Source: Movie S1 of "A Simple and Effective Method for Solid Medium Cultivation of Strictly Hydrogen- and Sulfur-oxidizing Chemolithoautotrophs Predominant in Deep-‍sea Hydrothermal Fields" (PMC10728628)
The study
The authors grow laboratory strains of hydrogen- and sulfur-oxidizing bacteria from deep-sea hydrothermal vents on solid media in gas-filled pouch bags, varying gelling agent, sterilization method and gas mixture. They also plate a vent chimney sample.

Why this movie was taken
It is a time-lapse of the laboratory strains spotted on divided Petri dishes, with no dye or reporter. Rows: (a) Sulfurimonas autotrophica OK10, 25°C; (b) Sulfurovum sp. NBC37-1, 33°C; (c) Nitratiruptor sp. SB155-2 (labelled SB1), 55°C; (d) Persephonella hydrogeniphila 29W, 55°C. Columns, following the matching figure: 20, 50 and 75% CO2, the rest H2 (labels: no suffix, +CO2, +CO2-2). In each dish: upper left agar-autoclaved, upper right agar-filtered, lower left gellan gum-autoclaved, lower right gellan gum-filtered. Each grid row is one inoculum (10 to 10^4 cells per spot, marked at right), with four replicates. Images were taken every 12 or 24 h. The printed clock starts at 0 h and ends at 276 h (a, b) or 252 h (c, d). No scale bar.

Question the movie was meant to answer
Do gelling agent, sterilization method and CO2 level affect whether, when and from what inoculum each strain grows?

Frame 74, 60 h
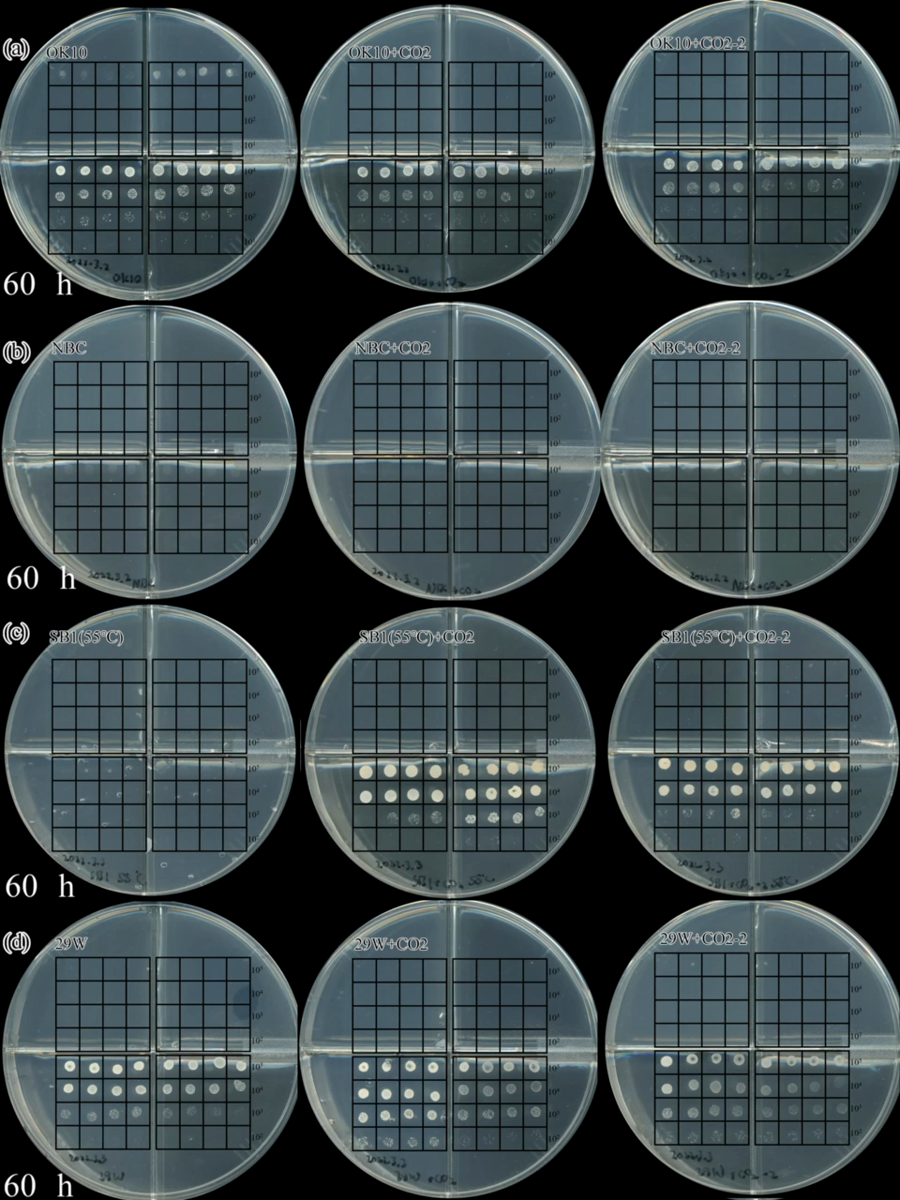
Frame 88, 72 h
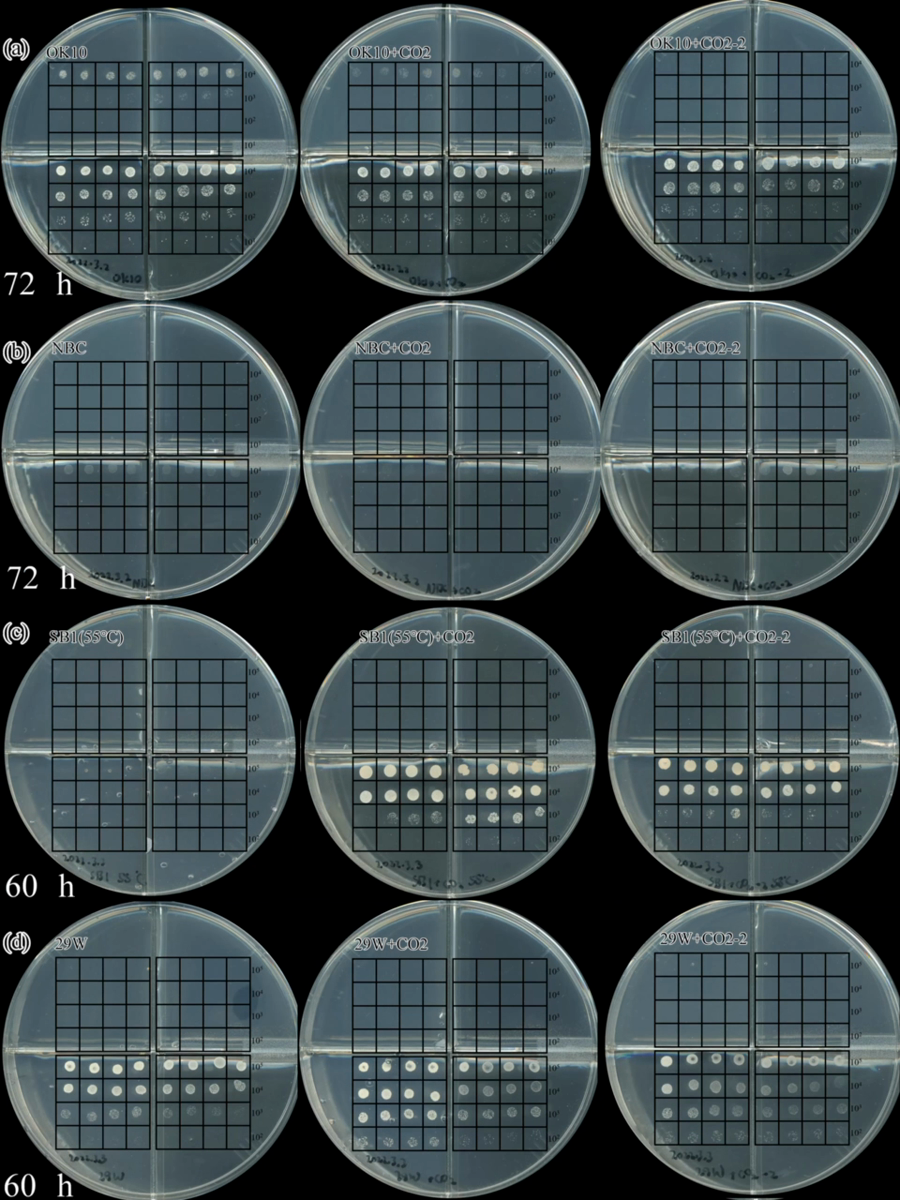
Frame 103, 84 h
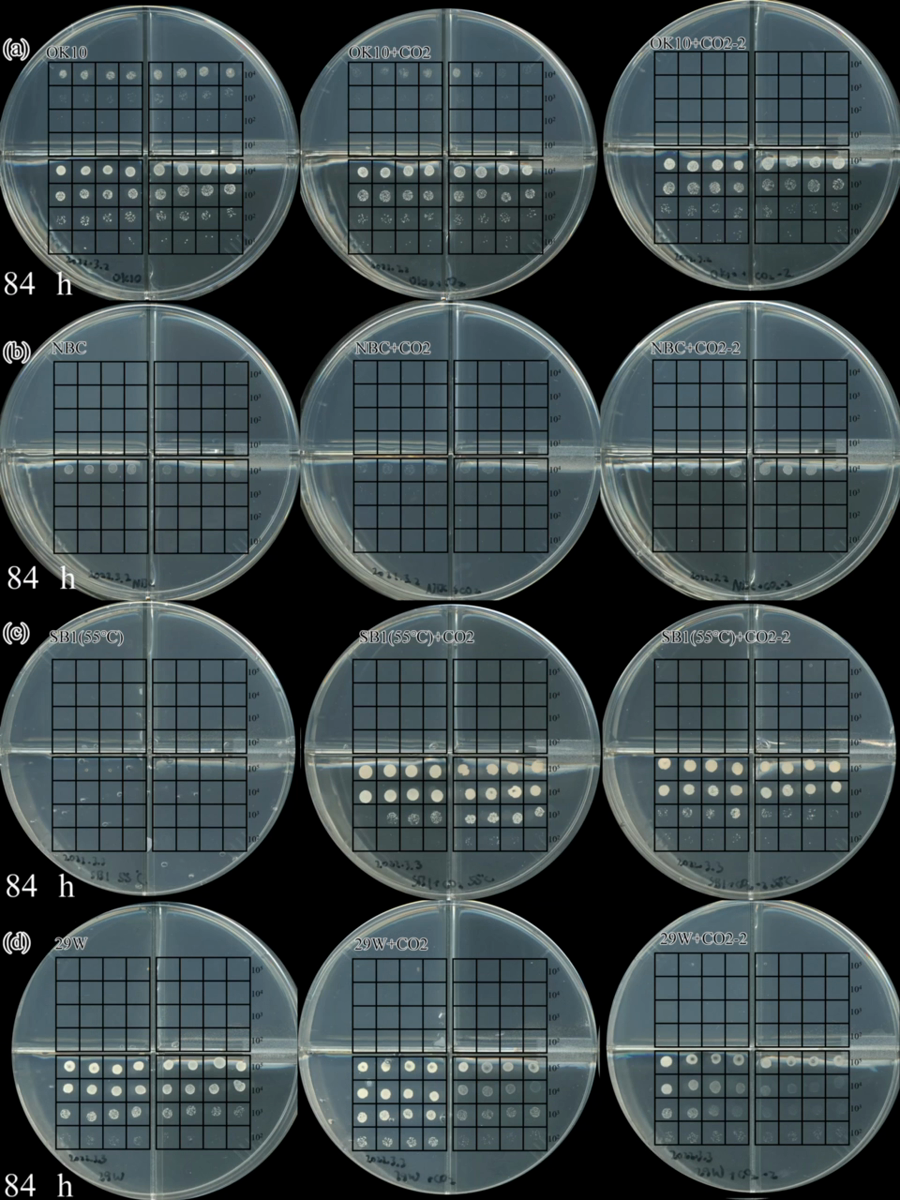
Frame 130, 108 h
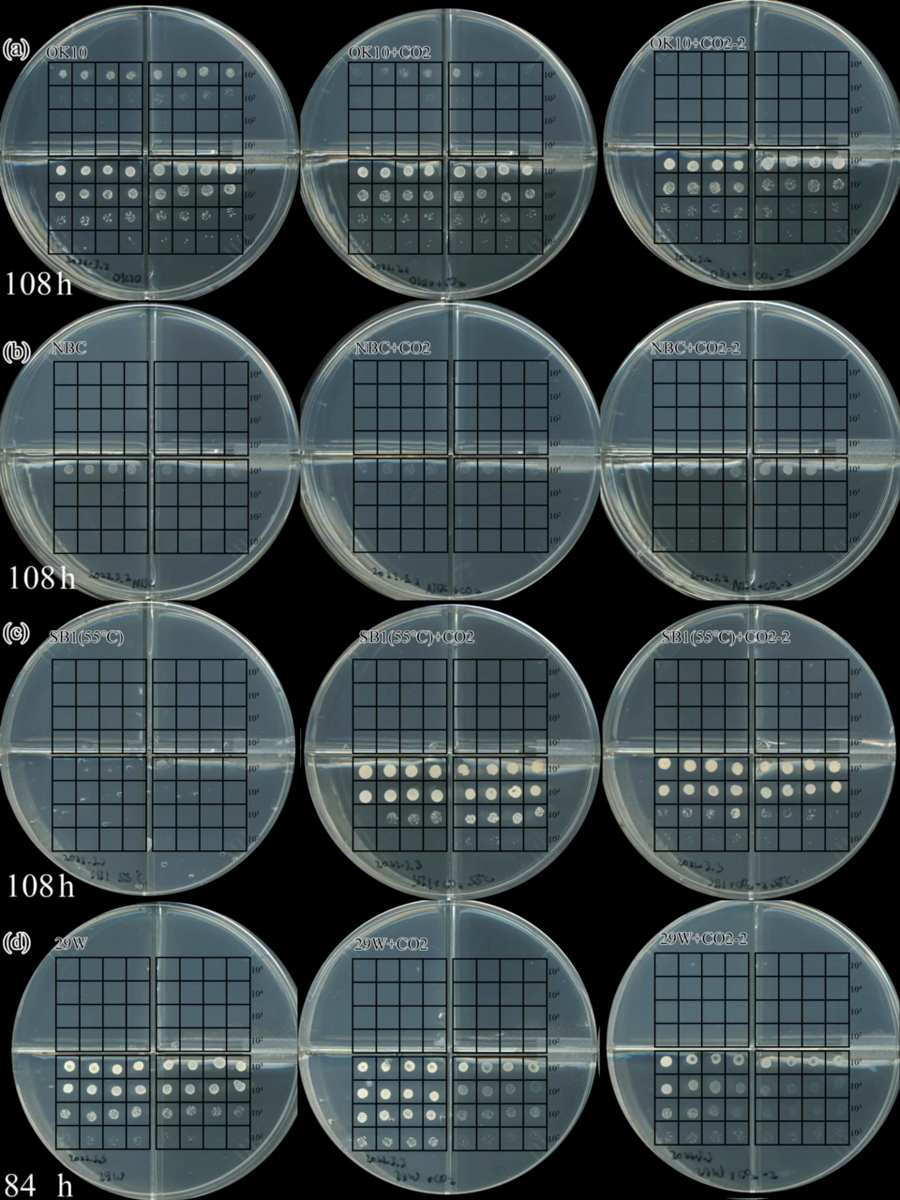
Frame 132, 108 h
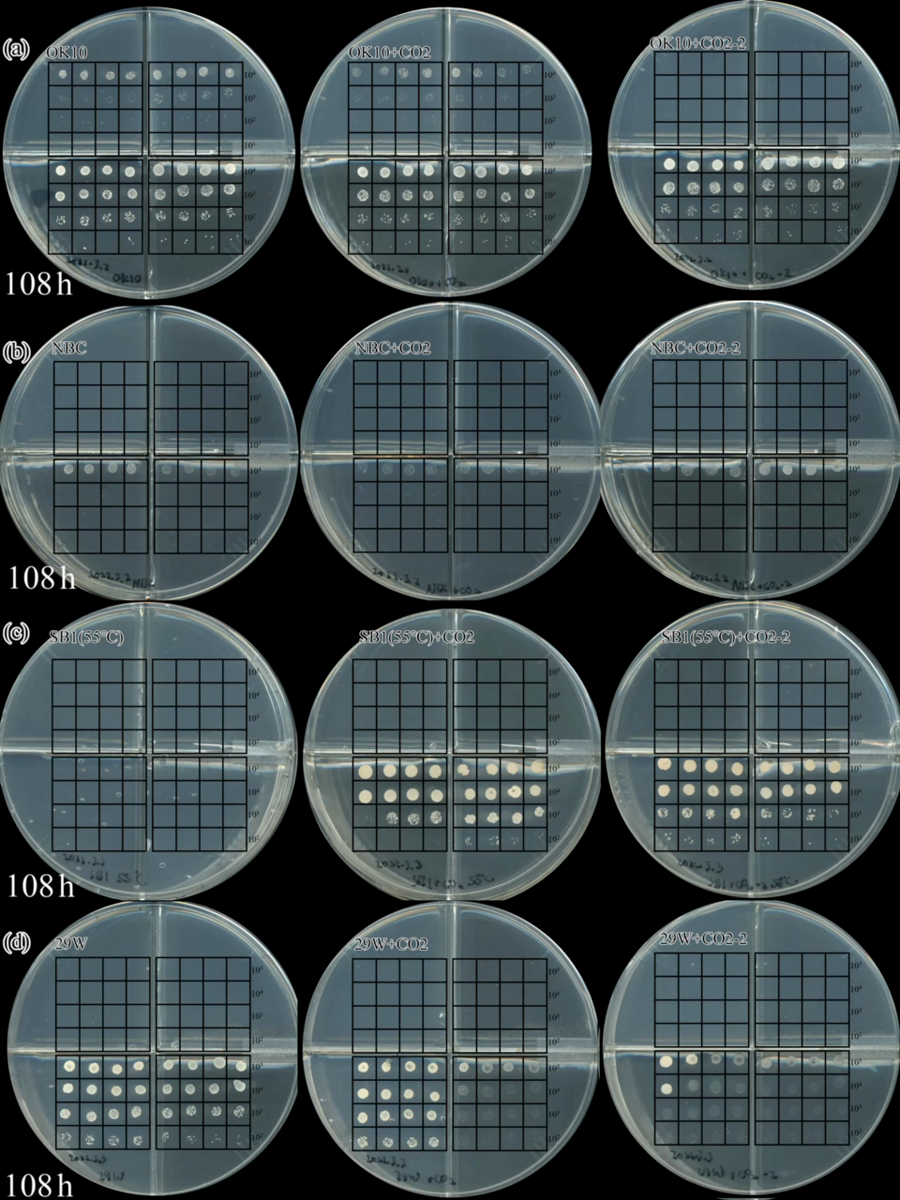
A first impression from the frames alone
Lasting lawns follow position in the dish as well as sterilization. Seen: lawns on filtered gellan at 50 and 75% form, then thin, while the best-preserved spots on autoclaved gellan lie toward the outer side. At 75% this graded loss within one quadrant is clear; at 50% the replicates nearest the divider also look weaker, less certainly. The filtered quadrant is always on the same side of the dish, so a side-to-side gradient could mimic an effect of filtration. The apparent benefit of autoclaving, opposite to the usual expectation of heat-made inhibitors, may therefore be partly positional. A true benefit, such as heat removing a harmful component or stiffening the gel, remains possible.

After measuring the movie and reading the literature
Bacterial spots fade by medium and dish position
Spots of a heat-loving vent bacterium grow and then fade under high carbon dioxide: at 50% the loss stops at the boundary between two differently prepared gels, while at 75% it is graded across the dish and a few spots partly or fully whiten again, for a reason the movie cannot show.

The deciding experiment, swapping the two gellan quadrants, is absent from the paper and movie. Medium and side are confounded, with one dish per gas. What follows separates what is seen from why.

Persephonella hydrogeniphila 29W first grows on both gellan media at all three gas mixtures. Counting 10^4 and 10^3 spots that later lose at least half their brightness gives 0 of 8 autoclaved and 0 of 8 filtered at 20% CO2; 0 of 8 and 8 of 8 at 50%; 6 of 8 and 8 of 8 at 75%. So the first reader's observation stands.

Position explains only part. At 50% the drop lies at the divider: 10^4 reads 114, 115, 109, 107 on the autoclaved side and 51, 33, 27, 11 on the filtered side at 84 h. Position is secondary there, and filtered spots beside the divider last longest. At 75% the same row falls smoothly, 99, 59, 39, 25 | 23, 12, 8, 14. That dish therefore cannot be used to argue for a benefit of autoclaving. Nitratiruptor in the same layout and at the same temperature shows no consistent matching bias, although one of its rows is denser on the left.

The final staircase at 75% is not just graded loss. Three of 16 autoclaved spots dimmed and then turned dense and cream; only one of them had lost more than half. Two more became half-opaque. No filtered spot did. Five of six half-lit spots are brightest toward already-dense neighbours, which suggests local help. But four exposed spots never fully recovered, a fixed upper-left direction fits four of the same five within 31 degrees, and one spot was lopsided before fading. Brightness cannot distinguish regrowth from sulfur, mineral or drying. I rate neighbour help at about one in three.

Acid stress is a possible cause, because gel pH is 5.7 at 75% CO2 and this strain's lower limit is 5.5, but it is untested and pH was not given for each sterilization method.

Plate edge effects are the nearest known problem. The source text discusses neither fading nor position; its sterilization comparison concerns colony formation, not persistence. Fig. 1D displays the end state under a 60 h caption, whereas the movie first shows it at 156 h. That mismatch is useful to readers.

Next: swap quadrants, replicate dishes, add a pH indicator, plate faded and re-whitened halves, and spot isolated lawns.

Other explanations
1. Position alone mimics filtration: explains 75%, fails the 50% step (0 of 8 vs 8 of 8). A compartment-level pouring or depth difference at 50% is NOT excluded. About 0.2 as the whole account.
2. Bias common to all 55 C dishes: Nitratiruptor in the same layout does not share it. At 50% its 10^3 row is denser on the filtered side (27 vs 81 at 84 h); at 75% 10^4 is equal (95, 97); but its 75% 10^3 row is denser on the left (39 vs 12), rising toward the divider. About 0.1.
3. Optics: right side of the 50% dish has darker background (93 to 67 at 60 h), but the 75% background is nearly flat (82 to 73) where the gradient is steepest, and Nitratiruptor is bright on the dark side. About 0.03.
4. Uneven spotting: 10^4 c1 was faintest of its row at 36 h, against it; 10^5 c1 already led at 36 h, for it. About 0.1.
5. A one-sided gradient (gas, vapour, drying or wetting) from the upper left producing both fading and whitening: fits 4 of 5 front directions within 31 degrees; fits less well 10^5 c3 (51 degrees). Outward toward the rim fits only 1 of 5 (12 degrees; others 59-114). About 0.4, the main rival to neighbour-linked recovery.
6. Sulfur or mineral deposit instead of regrowth as the cream opacity: red-minus-blue rises to 74-78 in recovered spots, but also in column 1 spots that never faded. About 0.25, compatible with the others.
7. Shared image effect: the 108 h dip and 132 h rebound partly affect all faint spots (10^3 c2-4: 12-14 then 19-22), so small rebounds are not counted; dense spots were steady (117-124 at 108 h).

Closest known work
Nearest opened: PMC10604075 (passages read), edge effect in fission yeast arrays; position on the plate alters growth and misleads fitness calls. Same confound; differs in being growth, not growth followed by loss.
PMC10728628 (opened): source; end state visible in Fig. 1D, unremarked.
PMC12599307 (passages read): self-acidifying Paenibacillus swarms stop growing and are kept alive by an alkalizing partner. Similar logic; differs in two species with pH measured; arrested cells were not revived by raising pH, which counts against easy rescue here.
PMC13584200 (passages read): autoclaving gelling agents creates inhibitors. Opposite sign, but not the same comparison: here gellan was autoclaved in both media and only the salts differed.
PMC7104283 and PMC4817691 (search abstracts only): separate autoclaving of phosphate; detoxification around resistant cells.
Left as new: the time course of collapse in 29W, the step at 50% versus gradient at 75%, and partial re-whitening, all from single dishes.

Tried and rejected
Neighbour test against fixed directions: neighbour direction fits best but upper-left is not excluded; probability lowered from my first draft. My earlier statement that opaque spots have gradients of 0-3 was too tight: the null set has median 3.8, 95th percentile 9.4, maximum 11.4. My automatic 'recovered' flag also marked trivial changes (10^2 c2, 10^3 c3 and c4), which I do not count. The nominal 7e-5 for three monotone rows is dropped as evidence, because rows share one dish. The Nitratiruptor 50% 10^5 row was discarded (centres missed the spots at the meniscus); filtered 10^5 at 75% is unreliable (meniscus glare). Grid detection failed for rows a-c, so mesophiles were only viewed. Literature searches gave no match for collapse plus re-whitening in this group. The original 29W description was not found or read.

